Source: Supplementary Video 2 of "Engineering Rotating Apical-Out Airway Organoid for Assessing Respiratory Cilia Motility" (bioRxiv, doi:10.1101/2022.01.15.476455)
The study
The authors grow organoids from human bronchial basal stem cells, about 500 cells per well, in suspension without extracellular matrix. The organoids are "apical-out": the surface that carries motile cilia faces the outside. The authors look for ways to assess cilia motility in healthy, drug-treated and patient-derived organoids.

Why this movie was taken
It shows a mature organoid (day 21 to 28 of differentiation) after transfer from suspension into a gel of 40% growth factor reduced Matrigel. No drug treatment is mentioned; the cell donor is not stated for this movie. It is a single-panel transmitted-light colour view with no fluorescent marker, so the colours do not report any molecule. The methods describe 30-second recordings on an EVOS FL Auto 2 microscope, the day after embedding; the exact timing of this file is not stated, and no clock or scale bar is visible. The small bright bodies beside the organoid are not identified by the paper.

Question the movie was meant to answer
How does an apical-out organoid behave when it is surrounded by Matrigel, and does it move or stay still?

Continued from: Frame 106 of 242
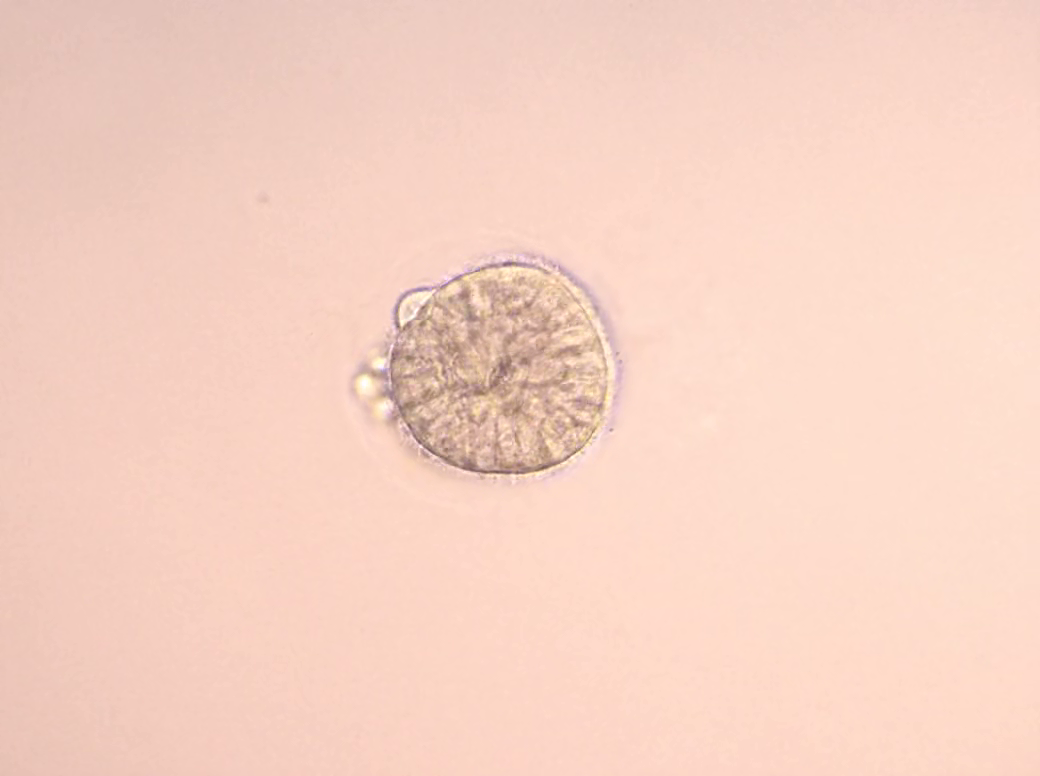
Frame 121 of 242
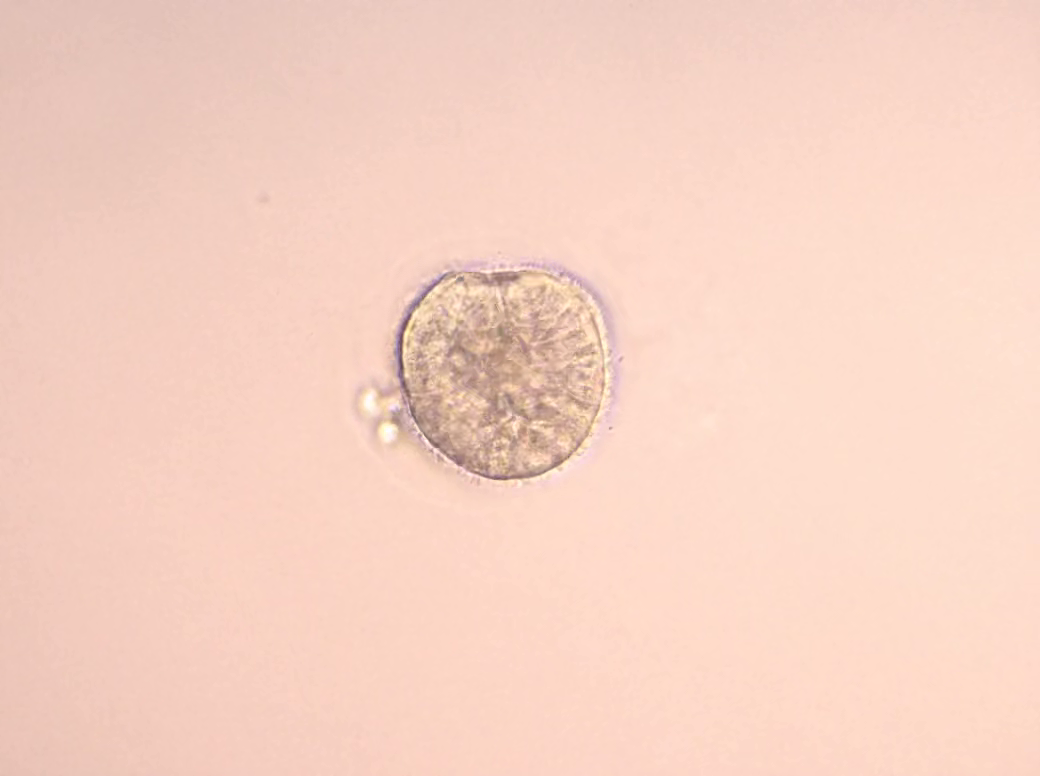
The organoid's cilia carry it into the last part of its third lap at an unchanged pace. The surface bulge rolls out of profile again, leaving a pale patch inside the rim about 38 frames after it last did so, or 4 to 5 seconds if the file spans 30 seconds. The upper rim then shows a clear crescent, flattens, and opens into the familiar dark cleft, which persists as a landmark and is therefore probably a fixed fold or junction between cell groups.

A small bright inclusion gives more direct evidence of roll in depth: it enters inside the flank near the refractile bodies and moves toward the centre within about three frames, as a structure carried across the near or far face would.

The refractile bodies slide back steadily by nearly a fifth of the organoid's radius, against the motion of the adjacent epithelium, undoing their earlier shift. Elastic recoil of the gel could do this, but so could cilia-driven backflow, so they are tethered or confined rather than simply dragged along.

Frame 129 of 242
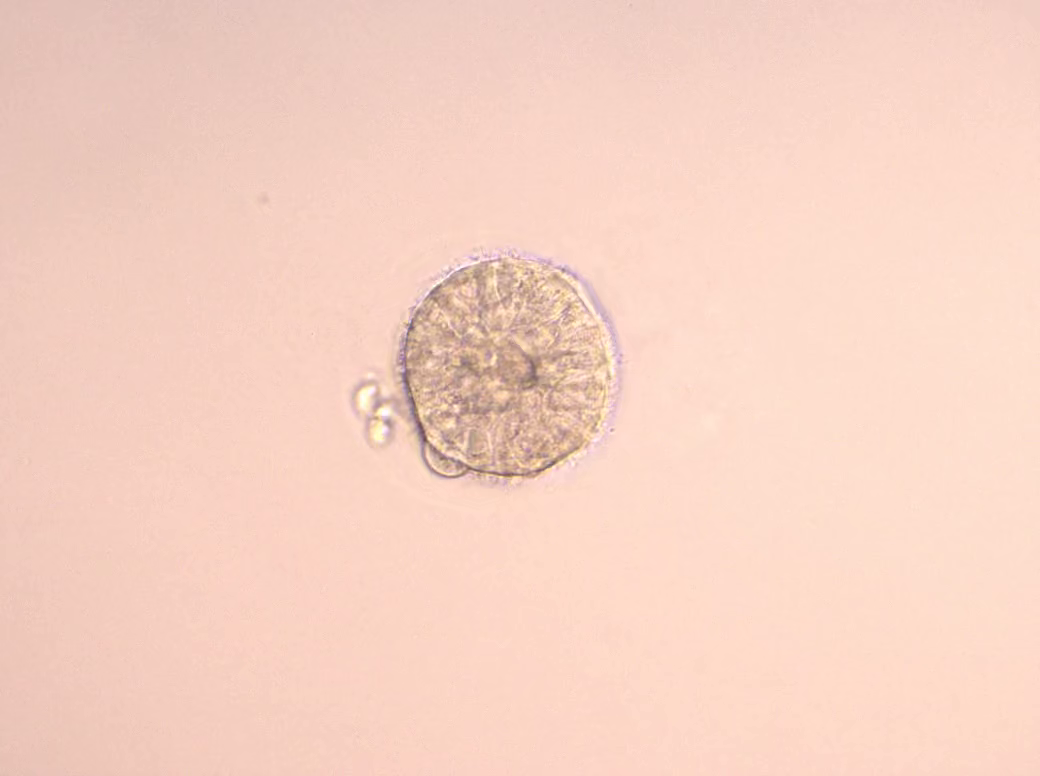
The organoid begins a fourth lap, its cilia still supplying steady torque. The smooth bulge re-enters profile at the same place on the lower flank, first as a low pale cap and then a full dome within about four frames. It is about 38 frames since its last entry, so the pace is unchanged.

As the cleft leaves the upper rim, the dark patch beneath it seems to move inward, reaching the organoid's centre within about eight frames. It slows in the plane of view as it nears the middle, whereas a mark on the near or far face should appear fastest there, so it may lie at some depth or be more than one structure. If it is the same mark, the dark spot I assigned to a fixed core may instead belong to the cleft. The oval beside it could still be a central cavity.

A ciliary fringe replaces the cleft at the rim, and the retreating flank again exposes three refractile bodies, still held in place.

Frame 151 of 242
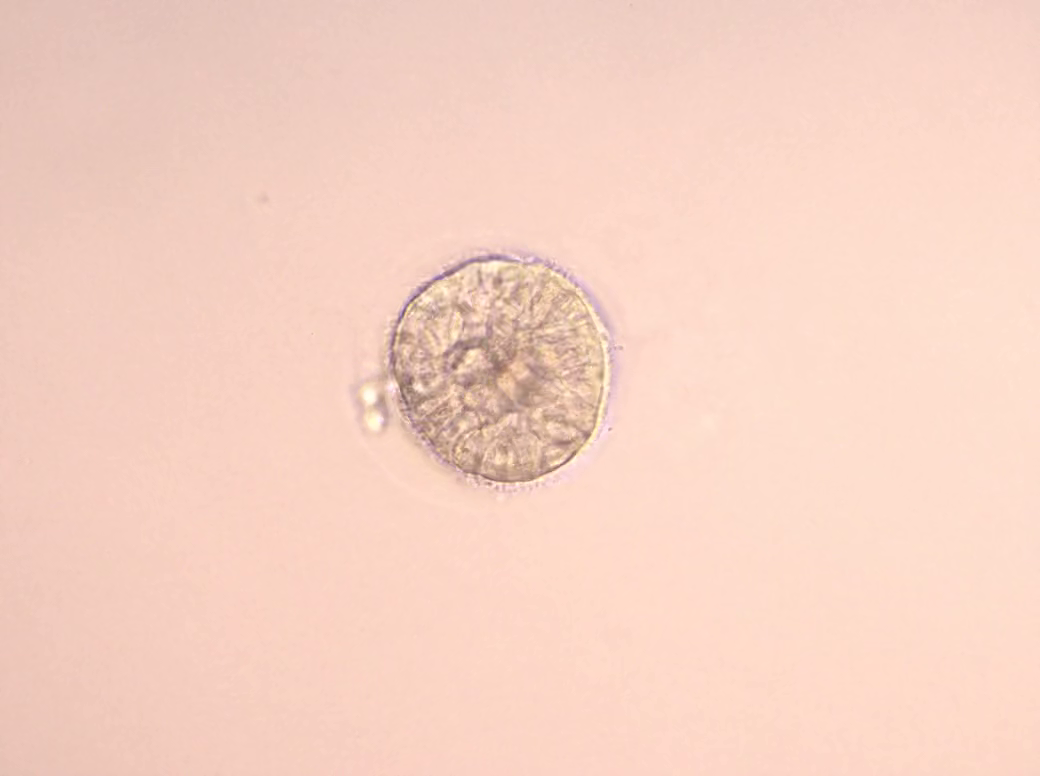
The organoid's cilia carry it through much of its fourth lap at close to the same pace. The surface bulge travels about 85 to 95° clockwise up the flank at a nearly even rate, then rolls out of profile as a bright patch, roughly 38 frames after it last did so. Steady ciliary torque against steady viscous drag would give this.

The bulge also repeats its shape changes: it is already low before it reaches the refractile bodies, begins to rise while still beside them, and is a full dome just beyond. That fits a turning profile better than squeezing by the bodies alone.

The bodies shift by about a fifth of the organoid's radius along with the epithelium, then drift partly back, as they did last lap. A forward and return movement tied to the lap suggests that the tissue's uneven shape pushes them and the gel springs back, though ciliary flow that varies round the surface could do the same. Constant flow would hold them displaced.

A dark arc around a pale, rounded profile now lies near the core, perhaps the edge of a small cavity.

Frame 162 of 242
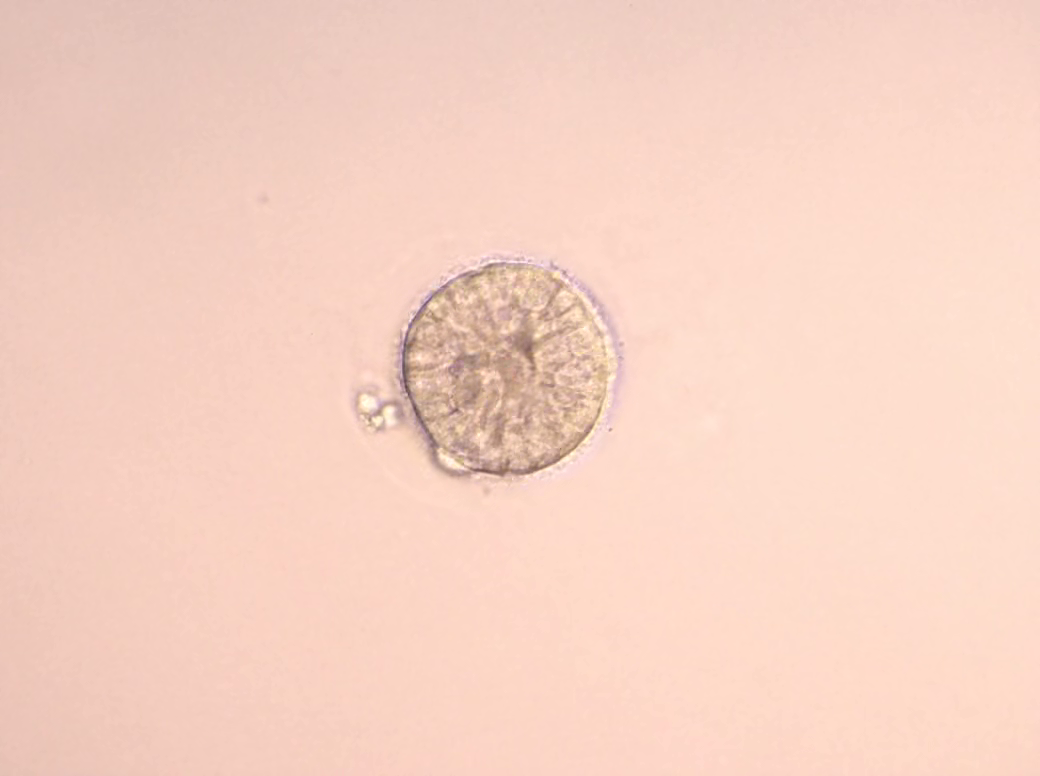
The organoid finishes its fourth lap and starts a fifth, its cilia still turning it in the same direction and perhaps slightly faster. A clear crescent spreads under the upper rim, the epithelium there flattens, the dark cleft follows, and the smooth bulge then re-enters at the lower flank, about 36 frames after its last entry instead of about 38. A pale patch inside that flank comes before the dome, as on earlier laps, so the bulging cell most likely rolls in from a face.

The bulge is out of profile for only about 13 frames this time, against 15 to 17 on earlier laps. It still spends more than half of each lap at the visible edge, as a cell circling a steady, tilted axis could.

The dark patch beneath the cleft barely moves at first, then a dark focus appears near the centre within two frames. If they are the same mark, this speeding up fits a fold on the near or far face, weakening my earlier doubt.

The refractile bodies again show three profiles and hardly shift, so they remain held outside the turning tissue.

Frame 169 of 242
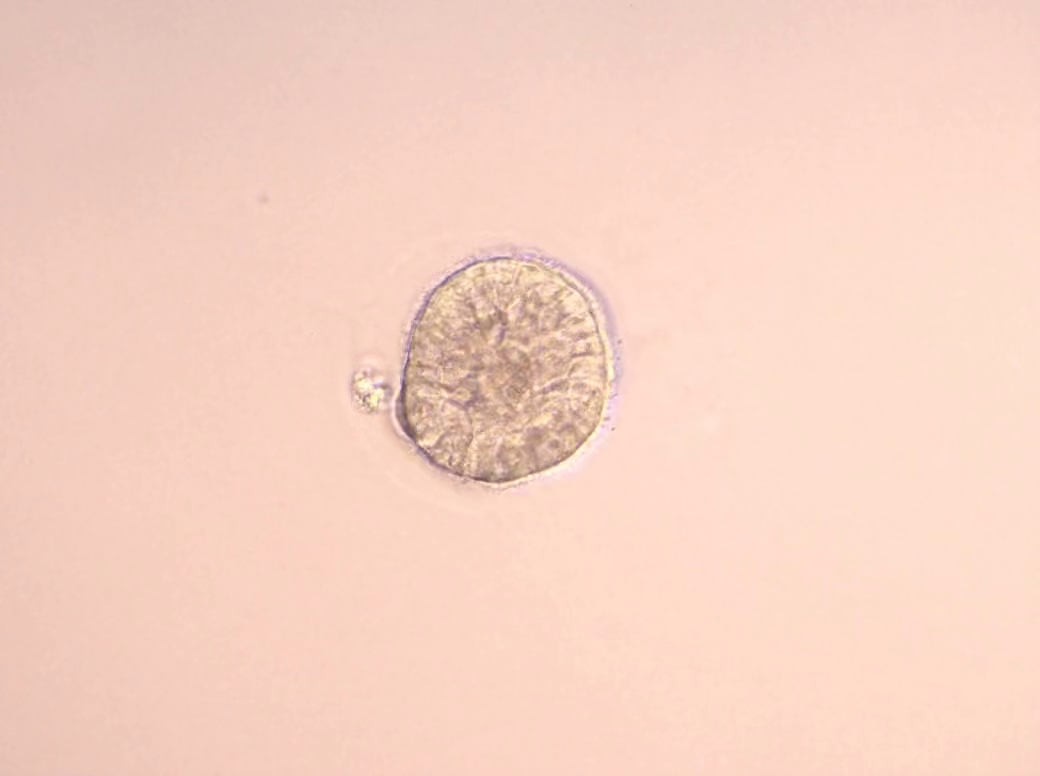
The organoid is well into its fifth lap, and it now advances farther per frame than on earlier laps. The surface bulge rises to a full dome, then rides about 30° clockwise to the refractile bodies as the tissue becomes taller in profile. This nearly repeats the configuration at frame 95, two laps ago, after 74 frames where the earlier pace would have needed about 77. Net ciliary torque may have risen or drag fallen, although a change in recording interval would look the same. The bulge sinks to a low, dark-edged cap before reaching the bodies, again favouring a turning profile over squeezing by them.

The refractile bodies shift nearly a fifth of the organoid's radius with the epithelium and draw into a tighter clump. Because this begins before the bulge arrives, the uneven flank or the fluid it drags probably pushes them first.

The dark focus near the core creeps past the centre, opens into an arc around an oval, then fades. A mark on the near or far face should probably cross faster, so my last note leaned too far toward a surface fold; the edge of a small internal cavity fits better.

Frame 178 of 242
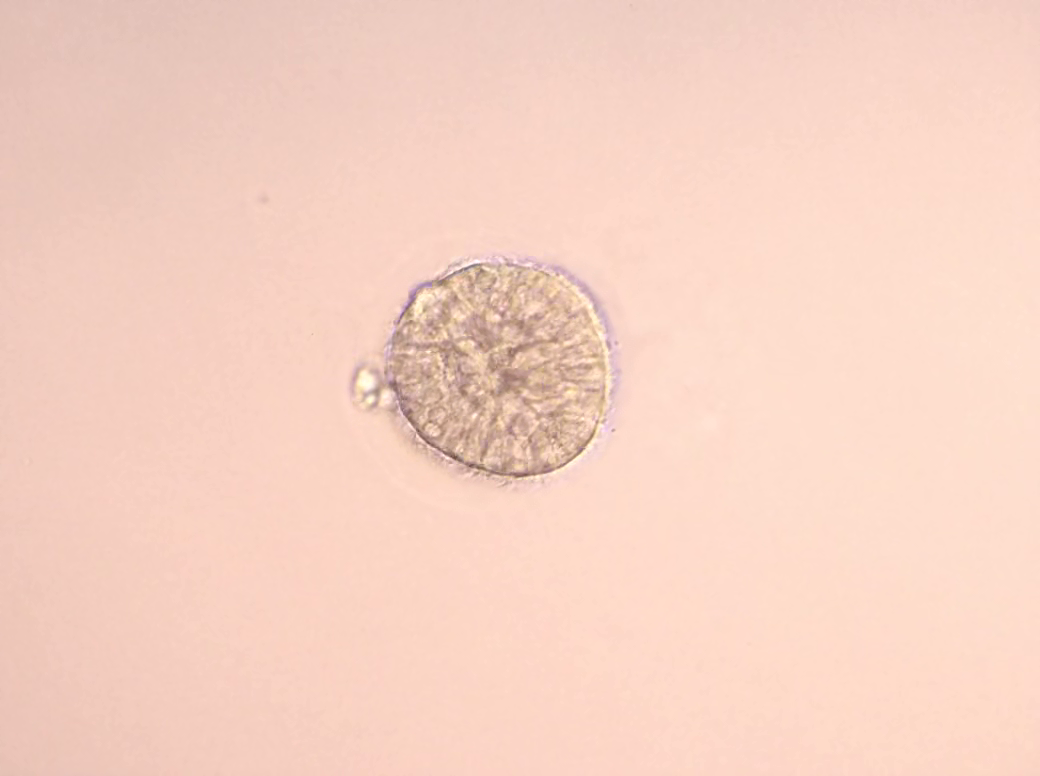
The organoid's cilia keep driving its fifth lap, carrying the surface bulge about 60° clockwise past the refractile bodies before it rolls out of profile. The bulge is low beside the bodies, stands as a full dome just beyond, then is replaced by a pale patch inside the rim in one frame, far too fast for a cell to retract a bleb.

This exit comes only about 30 frames after the last, rather than 38, and the bulge stayed in profile for about 17 frames instead of 20 to 23. The whole passage is compressed, with no single gap in it. The organoid may therefore be turning nearly a third faster, which at this scale needs more net ciliary torque or less drag; images taken further apart would look the same, and the file cannot separate these.

The notch on the lower rim becomes a pale patch and leaves, and small rounded profiles return inside the lower flank as they did after the bulge left near frame 73, supporting fixed cells or vesicles in a rigid tissue. The rounding flank closes on the refractile bodies, which loosen from their clump but hardly travel, so they remain held outside the turning epithelium.

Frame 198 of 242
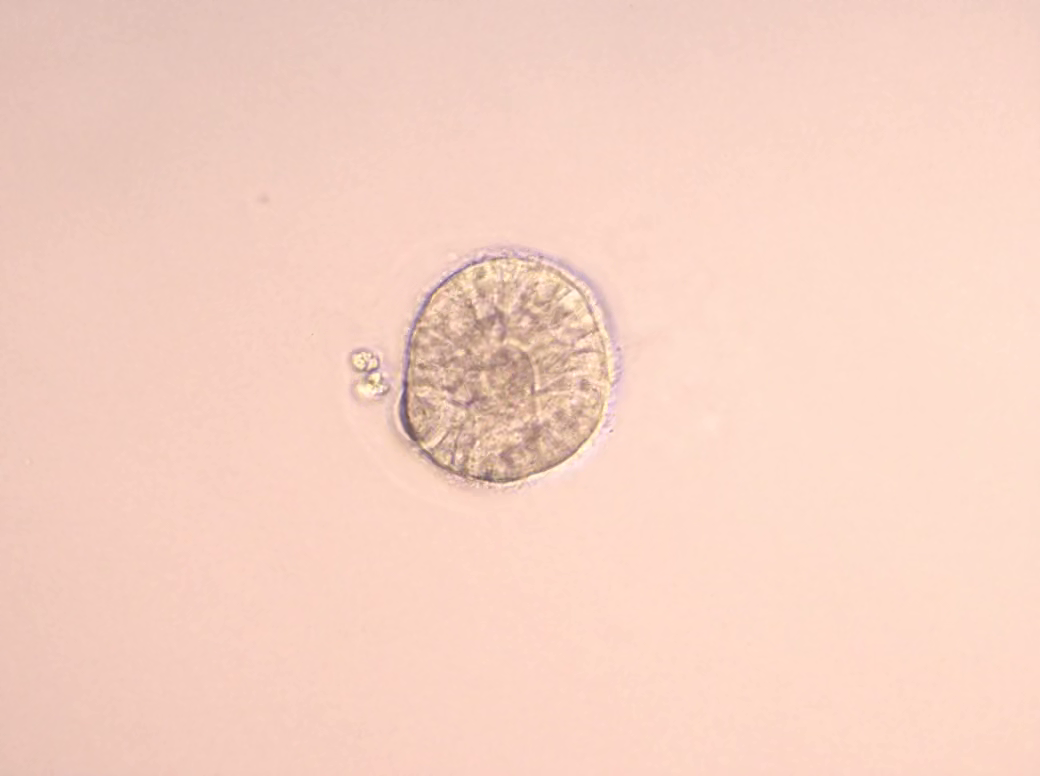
The organoid begins its sixth lap with its cilia still turning it in the same direction. The landmarks return in the usual order: a clear crescent spreads under the upper rim, the cleft follows, and the smooth bulge re-enters at the lower flank, then rides clockwise and sinks to a low, dark-edged cap below the refractile bodies.

The bulge again comes in early, about 30 frames after its last entry, and its time out of profile is also short, about 13 frames against 15 to 17 on the first laps. Both the visible and the hidden parts of the lap have shrunk, so the change is lasting and spread over the whole turn, not a brief burst or a single gap. A sustained rise in net ciliary torque or a fall in drag would do this; so would a longer interval between recorded images.

A bright inclusion reappears inside the flank, as before, and a dark arc beside the core opens into an oval, consistent with a small internal cavity. The refractile bodies slip back by about an eighth of the organoid's radius, then shift about a fifth of it with the epithelium, repeating their lap-by-lap rocking in the gel.

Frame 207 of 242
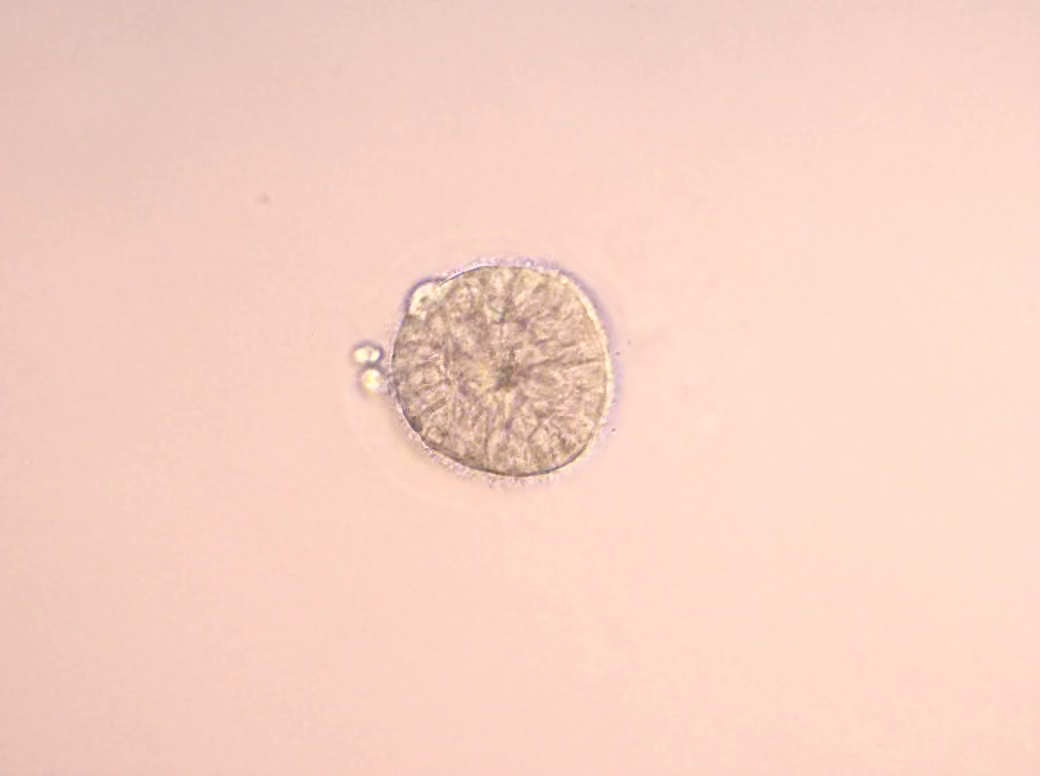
The organoid's cilia keep rolling the tissue through its sixth lap, carrying the surface bulge about 65° clockwise past the refractile bodies. The bulge is a low, dark cap beside them, stands as a clear dome just beyond, then becomes a pale patch with a small spot inside as it starts to leave profile. That spot could be cell contents, which would suit a swollen cell.

This near-exit comes about 29 frames after the last one, so the short lap is repeated at the same length. The new pace is steady, as constant ciliary torque against constant drag would give, whether the organoid truly turns faster or is recorded less often.

A notch on the lower rim again moves clockwise, pales and vanishes, and the profile changes from tall to round. Tall cells now radiate from a dark central focus, probably their basal ends meeting in the core. The bodies move about a tenth of the organoid's radius further with the epithelium and stop as the rounder flank closes against them, so the gel probably still retains them.

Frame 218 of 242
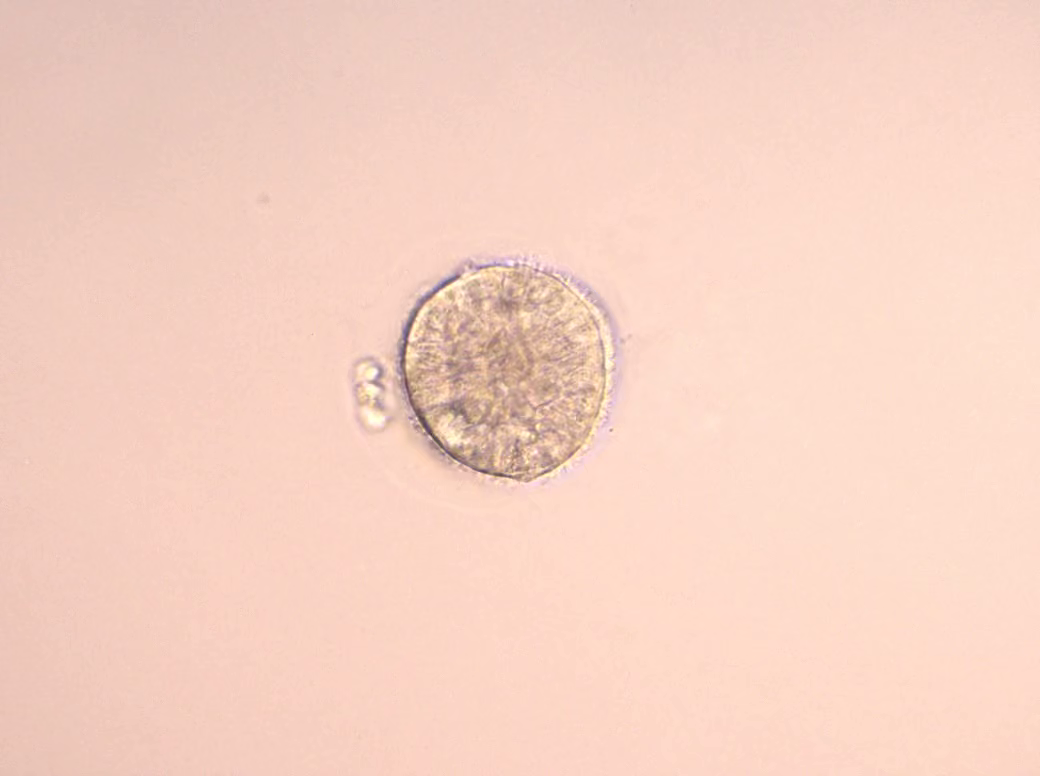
The organoid's cilia carry it out of its sixth lap in the same direction. The surface bulge leaves profile as a pale patch inside the rim, a clear crescent follows under the flattened upper epithelium, and the cleft opens there with a dark mouth and a thin dark line running inward from it toward the core. Within a frame the rim rounds up, and a new pale patch sits inside the lower flank, where the bulge normally re-enters.

Re-entry looks imminent, pointing to a third lap near 30 frames, so the quicker pace since about frame 150 persists.

Bright inclusions appear near the core and shift slightly toward the refractile bodies, probably as parts of the rolling tissue. Those bodies slip back by about a seventh of the organoid's radius, against the epithelium's motion, and a third is exposed as the flank withdraws. Their return begins as the bulge leaves and the flank starts to pull away, fitting gel that springs back when the tissue stops pressing on it, though a lap-dependent ciliary flow remains possible.

